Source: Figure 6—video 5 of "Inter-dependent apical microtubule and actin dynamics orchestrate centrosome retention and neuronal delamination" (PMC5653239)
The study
The authors image live slices of embryonic chick spinal cord to ask how actin and microtubules behave, and affect each other, as newborn neurons detach from the apical (ventricular) surface of the neuroepithelium.

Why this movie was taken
It is the vehicle control (DMSO only) for slices treated with taxol, a microtubule-stabilising drug. Chick neural tubes were electroporated with three constructs: pCIG-Neurog2, which promotes neuronal differentiation and labels the nucleus green; GFP-GPI, which labels the cell membrane green; and F-tractin-mKate2, which labels actin red. Overlap looks yellow or orange. Images are maximum projections of deconvolved wide-field stacks (typically 33–34 planes, 1.5 µm apart), taken every 10 min. The printed clock runs from 0 to 370 min. The wide left panel is the main view; the narrow right panel appears to be an enlargement of its right-hand end, but is not labelled. No scale bar is visible in the frames supplied.

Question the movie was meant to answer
Without drug, how do the actin signal and the shape and position of the labelled cell processes change over time, if at all?

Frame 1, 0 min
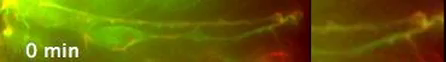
Newborn neurons in the embryonic chick spinal cord begin life as part of a neuroepithelium, each keeping a thin apical process anchored at the ventricle while its cell body lies further basally. In the endfoot, actin cables tied to N-cadherin adherens junctions hold the cell to its neighbours. From earlier work in this tissue, a differentiating neuron leaves by actomyosin constriction of that process, which sheds the apical tip with its ciliary membrane (apical abscission), and then withdraws the remainder. Neurog2 pushes these cells toward that step, GFP-GPI outlines their membranes and F-tractin reports filamentous actin. With only DMSO present, this slice shows what the machinery does with microtubule dynamics not altered by taxol.

At the start, the cells still look attached. A spindle-shaped cell body, filled with GFP signal, continues into a long slender process, and a second process runs beside it. Both reach an actin-rich, knobbly terminal region, probably their endfeet at the ventricular surface, although the frame does not mark that surface. F-tractin also lines parts of the shafts and the soma cortex, as expected for cortical actin. No break or obvious constriction is visible, but a single projected image cannot show whether abscission has begun.

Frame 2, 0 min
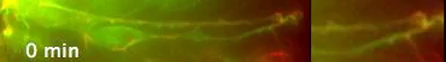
The cells have not changed, because no biological time has passed: the clock still reads 0 min, and both processes, the spindle-shaped soma and the actin-rich terminal region look the same as before. This repeated time point therefore says nothing yet about whether the attachments are stable or about to be lost. It does set the baseline: two continuous processes reaching the presumed apical endfeet, with F-tractin concentrated at their tips. From here, thinning or a gap near a tip, followed by the remaining process shortening toward its soma, would support abscission and withdrawal. Fading of F-tractin alone would not, since actin turnover, bleaching or drift out of focus could also cause it.

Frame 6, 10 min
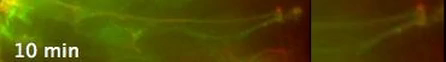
Both processes stay attached over these first 10 minutes, still converging on the presumed apical endfeet with no shortening toward the soma. What changes is the actin at the tips: the knobbly F-tractin cluster is now a compact, upright focus where the processes meet, with a fainter knob just beyond it. Junctional actin cables can probably rearrange this much in minutes through filament turnover and myosin pulling. The dim stretch between focus and knob could be an early narrowing, but it could equally separate two cells' endfeet or reflect a slight focus change, so it is not yet evidence of abscission.

The soma and shafts dim along with the surrounding tissue, which points to focus or bleaching rather than membrane loss. The lower process can no longer be followed clearly back to the spindle-shaped soma, so my earlier statement that they are continuous should be held as probable.

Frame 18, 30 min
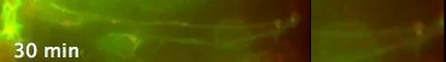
Both processes keep their apical attachments through 30 min, and neither tip withdraws toward its soma. The endfeet now look like two separate structures: the upper process ends at the nearer F-tractin focus, while the lower one appears to pass beneath it and reach the farther knob. The dim stretch I raised as a possible narrowing is therefore more likely the space between two cells' endfeet. The nearer focus becomes smaller and weaker, probably through actin turnover or relaxation at the junction, though focus and bleaching could contribute; without retraction, this is not abscission.

The lower process can again be followed most of the way to the spindle-shaped soma, whose apical pole stays bright, which strengthens their probable continuity. Small bright beads appear at different places along the shafts. They may be local swellings or travelling actin- and membrane-rich cargo, but 10-minute sampling cannot show whether any bead moved. The brightening of labelled cells at the far basal end has no clear link to these attachments.

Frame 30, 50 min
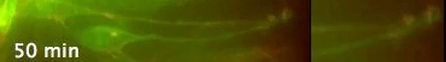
Both neurons stay attached while the lower one moves its cell body basally. Its soma shifts away from the endfeet more than twice as far as the endfeet themselves move the same way, so tissue drift explains only part of it. The process remains continuous to the tip, so the cell is probably lengthening it as the nucleus translocates, and the soma is not yet pulling its attachment free. A compact spot persists at the soma's apical pole, where the cell now tapers into the shaft. It is as rich in GFP-GPI as in F-tractin, so it need not be purely cortical actin; a Golgi or vesicle cluster is another possibility, since in mouse radial glia the Golgi lies just apical to the nucleus (PMC4754753).

The lower process can now be traced from soma to endfoot region, which settles the continuity I had called probable. Just basal to its tip, an F-tractin-rich streak appears by 40 min and remains, weaker, at 50 min. Actin may be accumulating locally there, but the shaft neither narrows nor breaks, so abscission is not evident. A dense actin patch near the upper process's basal end is prominent only at 40 min, perhaps through brief remodelling or a focus change.

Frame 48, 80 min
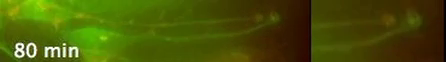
Neither neuron detaches between 50 and 80 min, and the lower cell's lengthening pauses. Its soma and both endfeet shift basally by similar amounts, leaving the process about the same length, while the bright cell at the basal edge slides out of view. Retraction would shorten a process toward its soma, so this is probably movement of the whole slice.

The lower process now joins the farther knob without a visible gap, which supports my assignment of the two endfeet. From 60 min that knob looks like a small ring, and by 80 min its GFP-GPI signal is clearer, whereas the nearer endfoot stays relatively F-tractin-rich. The ring could be the cell's junctional actin and membrane around its apical surface, seen obliquely, though focus may contribute. The F-tractin streak behind the lower tip fades into a smooth shaft by 80 min, so that local enrichment was not followed by constriction here. The double-labelled spot at the soma's apical pole persists and moves with the cell body.

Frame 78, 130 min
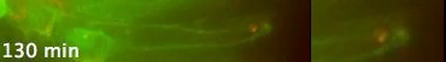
Both neurons still hold their apical endfeet at 130 min, and the contrast between the endfeet sharpens. The nearer one becomes a compact focus at 90 min, when its F-tractin signal about doubles, and it keeps that gain, suggesting a sustained local actin concentration, as junctional contraction could produce. The farther one loses its ring shape, becoming a diffuse GFP-GPI patch with little F-tractin. The two end slightly closer together. The lower process runs so close beneath the nearer focus, especially at 110 min, that my assignment of endfeet to cells remains provisional. The upper shaft is bent and faint just behind its tip by 130 min; thinning or focus could explain this, and no recoil supports a break.

The lower soma changes from a tapered spindle to a blunter, angular shape from about 110 min, and its double-labelled spot now sits inside its outline rather than at the apical pole, probably through reshaping of the cell body. Short side protrusions, clearest at 90–110 min, appear on the shafts and largely disappear, consistent with brief filopodium-like exploration.

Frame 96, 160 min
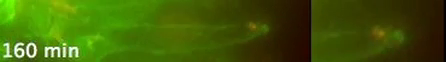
Both neurons keep their apical endfeet through 160 min, and the upper one shows it had not broken. Its shaft, bent and faint behind the tip at 130 min, is nearly straight by 160 min and can be followed much closer to the nearer focus. A moving neighbour may account for part of the bending: from 150 min a diffuse oval with weak F-tractin signal lies between the processes, and the upper shaft arches along it before straightening. It could be an out-of-focus cell body.

Actin at the nearer endfoot stays concentrated, looking strongest around 140 min and looser by 160 min. This suggests continuing turnover without progressive constriction, although focus may contribute. The farther endfoot condenses again into a small GFP-GPI-rich ring, still reached by the lower process, so its earlier diffuse look was not lasting membrane loss. The lower soma becomes less distinct, with bright short projections at its edge by 160 min, probably from cortical remodelling; its process does not visibly retract.

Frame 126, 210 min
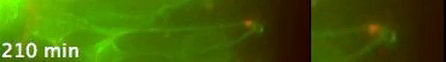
Both endfeet stay anchored through 210 min, and neither process recoils from them. The nearer endfoot gains actin: its F-tractin rises by about half to 190 min, eases at 200 min and is still about a third higher at 210 min than at 160 min, when it was a loose, mixed cluster. By then it is a compact focus with little GFP-GPI overlap, consistent with growing junctional compaction. The two endfeet draw together by 190 min and return to a wider spacing by 200 min without either letting go. The lower process passes beside the nearer focus to the GFP-GPI-rich farther endfoot, again supporting separate endfeet. Its basal stretch fades while its tip stays continuous, probably through focus or an overlapping cell rather than a break.

The labelled cell body seems to enlarge from 190 min and lies closer to the endfeet by 210 min. It may have translocated apically, or a different cell may have come into focus. By then it has two arms, one apparently merging with the upper shaft and one curving toward the lower side. I should therefore withdraw my claim that the lower process's continuity with this soma was settled: projection overlap leaves both assignments uncertain.

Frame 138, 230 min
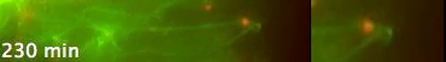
Both endfeet remain anchored at 230 min, while actin at the nearer one builds up further. Its F-tractin focus becomes larger, rounder and brighter by 220 min and stays so, consistent with actomyosin concentrating at the junction. It shifts slightly basally, a little more than the GFP-GPI-rich farther endfoot, but a move this small is not withdrawal. The upper shaft still reaches it; an F-tractin streak along its middle at 220 min has weakened by 230 min, so that enrichment was transient. The lower process bends at 220 min and then straightens near its tip, suggesting slack or a passing neighbour rather than recoil.

The two-armed cell body dims at 220 min and returns with several short projections, probably through cortical remodelling plus a focus change. At 220 min the upper shaft seems to continue basally past it, so their apparent merging may have been overlap. A separate F-tractin spot brightens farther basally, with no clear link to either process.

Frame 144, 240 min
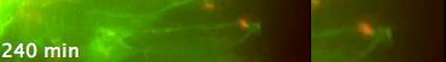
Both endfeet stay anchored at 240 min, and the nearer one carries the strongest total F-tractin signal so far. Its rounded focus becomes oblique and elongated, with some GFP-GPI overlap, and sits slightly more basally while the farther endfoot hardly moves. Actomyosin pulling on the junction could stretch the focus, but the neighbouring F-tractin spot is also drawn out at this time, so tilt or slice movement during the stack is at least as likely. The upper shaft still runs to the focus, brighter and beaded, so this is not withdrawal. The farther endfoot changes from a small hook to a short GFP-GPI-rich bar facing the presumed ventricle, perhaps its apical membrane seen edge-on, and the lower process still joins it.

The cell body looks larger and brighter, and the upper shaft now appears to reach its upper edge, again making continuity plausible but not proven. Cells at the basal edge and an oblique neighbouring process brighten too, so much of this apparent enlargement is probably focus rather than growth.

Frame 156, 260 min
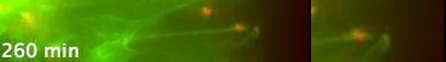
The nearer endfoot may be starting to draw away from the apical surface, although its cell has not clearly detached. Both endfeet move basally together by 250 min, partly with a neighbouring actin spot, so some of this is probably tissue movement. By 260 min the farther endfoot has returned apically while the nearer F-tractin focus has not, widening the space between them. Early withdrawal could do this, as could local tension or tilt. The focus is also smaller, with more GFP-GPI overlap on its basal side, where the upper shaft runs straight into it. No shed tip is evident.

The farther endfoot opens from a bar into a GFP-GPI ring at 250 min, then narrows to a hook, probably the same apical membrane seen at changing angles. The lower process still approaches it, faintly.

The cell body changes from angular and multi-armed to a shape tapering toward the upper shaft by 260 min, making their continuity more likely, although an oblique neighbouring process overlaps there.

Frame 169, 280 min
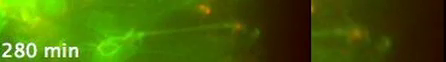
The nearer endfoot draws further from its neighbour, which strengthens the suggestion that its cell has begun to leave the apical surface. The space between the endfeet widens by about another fifth between 260 and 280 min, even though both shift slightly back and forth with the tissue. The upper shaft still reaches the F-tractin focus, and by 280 min a faint taper of GFP-GPI membrane extends beyond it toward the farther endfoot. The actin may therefore mark a neck behind the apical tip, as an abscission site would, though tilt could look similar. F-tractin at the focus falls by about 30% by 280 min, roughly twice the loss at the neighbouring actin spot, so part of the fall is probably local disassembly or spreading. No separate shed tip is evident.

The cell body changes from a broad, angular outline at 270 min to a compact GFP-GPI ring with a knobbly neck leading into the upper shaft. With the oblique neighbour now faint, their continuity looks more convincing. The rounding and tapering probably reflect cortical remodelling around the nucleus. The lower process is too faint to judge its attachment.

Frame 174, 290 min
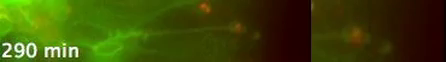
The nearer endfoot keeps the wider spacing it had reached from the farther one, and the upper shaft still leads to it. Its actin does not recover: the F-tractin focus looks rounder and more distinct mainly because the GFP signal around it has dimmed, and its own signal is about a tenth lower than at 280 min. A faint GFP-GPI rim surrounds the focus, with a small bulge on its apical side, as if an actin-rich core sat just behind a membrane tip. Labelled structures and background dim together across the slice, so the fainter shaft and farther endfoot probably reflect illumination or focus rather than membrane loss.

The cell body flattens from a compact ring into a longer oval, with a clearer basal extension and short projections along its neck, probably through cortical remodelling. The oblique neighbouring process reappears, running from near this neck toward the neighbouring actin spot, which may be its own tip. Because both processes converge there, the soma's continuity with the upper shaft is likely but not exclusive.

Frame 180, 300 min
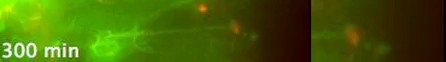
The nearer endfoot may be starting to part from its apical tip. It remains clearly farther from its neighbour than before 250 min, and a small GFP-GPI bead now lies in the gap, where a bulge on the focus was seen at 290 min. The bead could be a membrane fragment being pinched off, a thin bridge or part of the farther endfoot; no constriction is resolved and the shaft has not recoiled, so it does not establish abscission. F-tractin changes from a rounded core to an oblique wedge with GFP-GPI concentrated at one end, but it brightens no more than the neighbouring actin spot does, so junctional tightening need not be invoked. The endfeet and that spot shift slightly basally together, which points to tissue movement.

The cell body rounds from a long oval into a broader ring with many short projections, while its neck straightens into the upper shaft and bears a branched tuft. This suggests active cortical remodelling, although sharper imaging probably reveals some of the detail. GFP signal recovers across the slice, so the dimming at 290 min was probably illumination or focus rather than bleaching.

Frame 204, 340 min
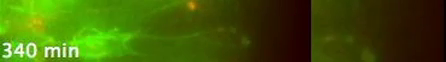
The nearer endfoot now shows the movie's best evidence for apical abscission. Its F-tractin focus dims by 310 min, though no more than the neighbouring actin spot, and then loses more than half its remaining signal by 320 min while that spot stays bright, so this second step is local rather than bleaching. In its place, the upper process ends in two faint beads. Their spacing is unchanged at 330 min but nearly doubles by 340 min: the distal bead stays beside the farther endfoot, while the proximal bead and the visible shaft end move back further. Probably the actin-rich junction has contracted and disassembled, leaving a membrane fragment apically as the process begins to withdraw. Contraction itself is not resolved, and tilt or a thin, unseen bridge remains possible. The distal bead is probably the one already present at 300 min, since it keeps a similar place beside the farther endfoot.

The cell body elongates by 320 min, then becomes broader and ragged while its basal edge advances. That exceeds the tissue drift, suggesting basal translocation or extension, although overlapping cells may contribute.

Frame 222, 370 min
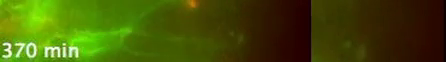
The upper process stays separated from its distal bead to the end of the recording, which strengthens the case for apical abscission. By 350 min the proximal bead has largely faded, leaving a gap between the visible shaft end and the distal bead that is two to three times the bead spacing at 330 min. By 360 min the shaft runs level instead of rising toward that bead, as if it no longer pulls on it, and its visible end lies further back still. The distal bead stays beside the farther GFP-GPI endfoot as both shift slightly basally from 360 min, so it is probably a membrane remnant held apically. No F-tractin focus re-forms there. At 370 min the shaft is too faint to measure retraction, fading may exaggerate the earlier gap, and a thin bridge cannot be excluded.

The cell body stays elongated: its basal part remains advanced and edges further basally, while the neighbouring actin spot hardly moves and the body's own apical pole changes little. This supports basal extension or translocation rather than tissue drift. By 360 min its apical pole tapers directly into the oblique neighbouring process, making its continuity with the upper shaft less certain than I suggested.

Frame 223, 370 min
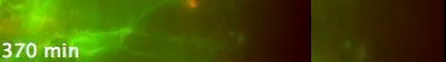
The cells show no change, because this frame repeats the 370 min time point and no biological time has passed. The small GFP-labelled remnant still lies beside the farther endfoot, no F-tractin focus has re-formed there, and the upper process is too faint near its end to measure how far it has withdrawn. The repeat therefore neither strengthens nor weakens the case for abscission.

Taken as a whole, this neuron, exposed only to vehicle, built up endfoot actin from about 90 to 240 min while it stayed anchored. The actin then declined as the endfoot drew away from its neighbour between 250 and 280 min, and a membrane bead appeared in the gap by 300 min. Most of the remaining focus was lost between 310 and 320 min, and by 340 min the process end had moved back from the bead, which stayed apically. That order fits actomyosin-driven abscission followed by withdrawal, although myosin and constriction were not seen. One cell seen in projection, with an uncertain soma and a possible unseen bridge, makes this likely rather than proven.

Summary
Newborn spinal neurons stay anchored at the ventricle by an apical process whose endfoot is held by actin-linked adherens junctions. In chick spinal cord, actomyosin constriction lets the neuron leave its apical tip behind while the process withdraws (PMC7892903). Here, two labelled processes reached presumed endfeet from 0 min. By 50 min one soma had moved basally without its process detaching; later overlap made soma assignments uncertain. F-tractin at the nearer endfoot rose about sixfold between 80 and 240 min, with small dips, then declined. Between 250 and 280 min this endfoot drew away from the farther one, and a GFP-GPI bead lay between them by 300 min. Most of the remaining actin focus vanished between 310 and 320 min, while a neighbouring actin spot stayed bright. By 340 min the process end had moved back from the distal bead, which remained beside the farther endfoot to 370 min. This is probably abscission with the start of withdrawal.

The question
The movie answers partly. In vehicle alone, actin at the nearer endfoot builds up, declines and is lost, while the upper process stays long and slender until its visible end moves back from a membrane bead at 340–360 min. The endfeet shift basally, partly through slice movement. Other vehicle-only movies in the study, showing membrane alone or membrane with microtubules, also show a process end withdrawing from a small remnant, which supports this reading. In the paired taxol actin movie, the one visible process keeps an F-tractin-bearing tip to 360 min; one cell in each cannot establish a drug effect. Constriction was not resolved, a hidden bridge is possible, microtubules were unlabelled, and the lower process fades from view after 260 min, so its fate is unknown.

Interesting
1. Endfoot actin built up for over two hours, and the endfoot began to draw away only as that signal started to fall. Actin accumulation may be insufficient without junction loss: other work reports that myosin activation alone does not cause detachment (PMC7892903). Confidence is moderate, because the neighbouring spot also brightened between 200 and 260 min and focus may contribute. Faster 3D imaging of F-tractin with myosin and N-cadherin reporters, plus acute myosin inhibition, could test this.

2. The two endfeet differed: the nearer became actin-rich, while the farther stayed GFP-GPI-rich and alternated between ring, bar and hook. They may be at different stages of differentiation, or viewed at different angles. Confidence is low to moderate. Labelling N-cadherin, ZO-1 and a Neurog2-responsive reporter in sparsely marked cells could distinguish these.

3. A soma moved basally by 50 min with a persistent spot at its apical pole, equally rich in F-tractin and GFP-GPI, while its process stayed attached. The spot may be actin helping to move the nucleus, or a Golgi or vesicle cluster. Confidence is high for the movement and low for the spot's identity. Golgi, centrosome and nuclear markers would show what it is, and local actin inhibition would test its role.

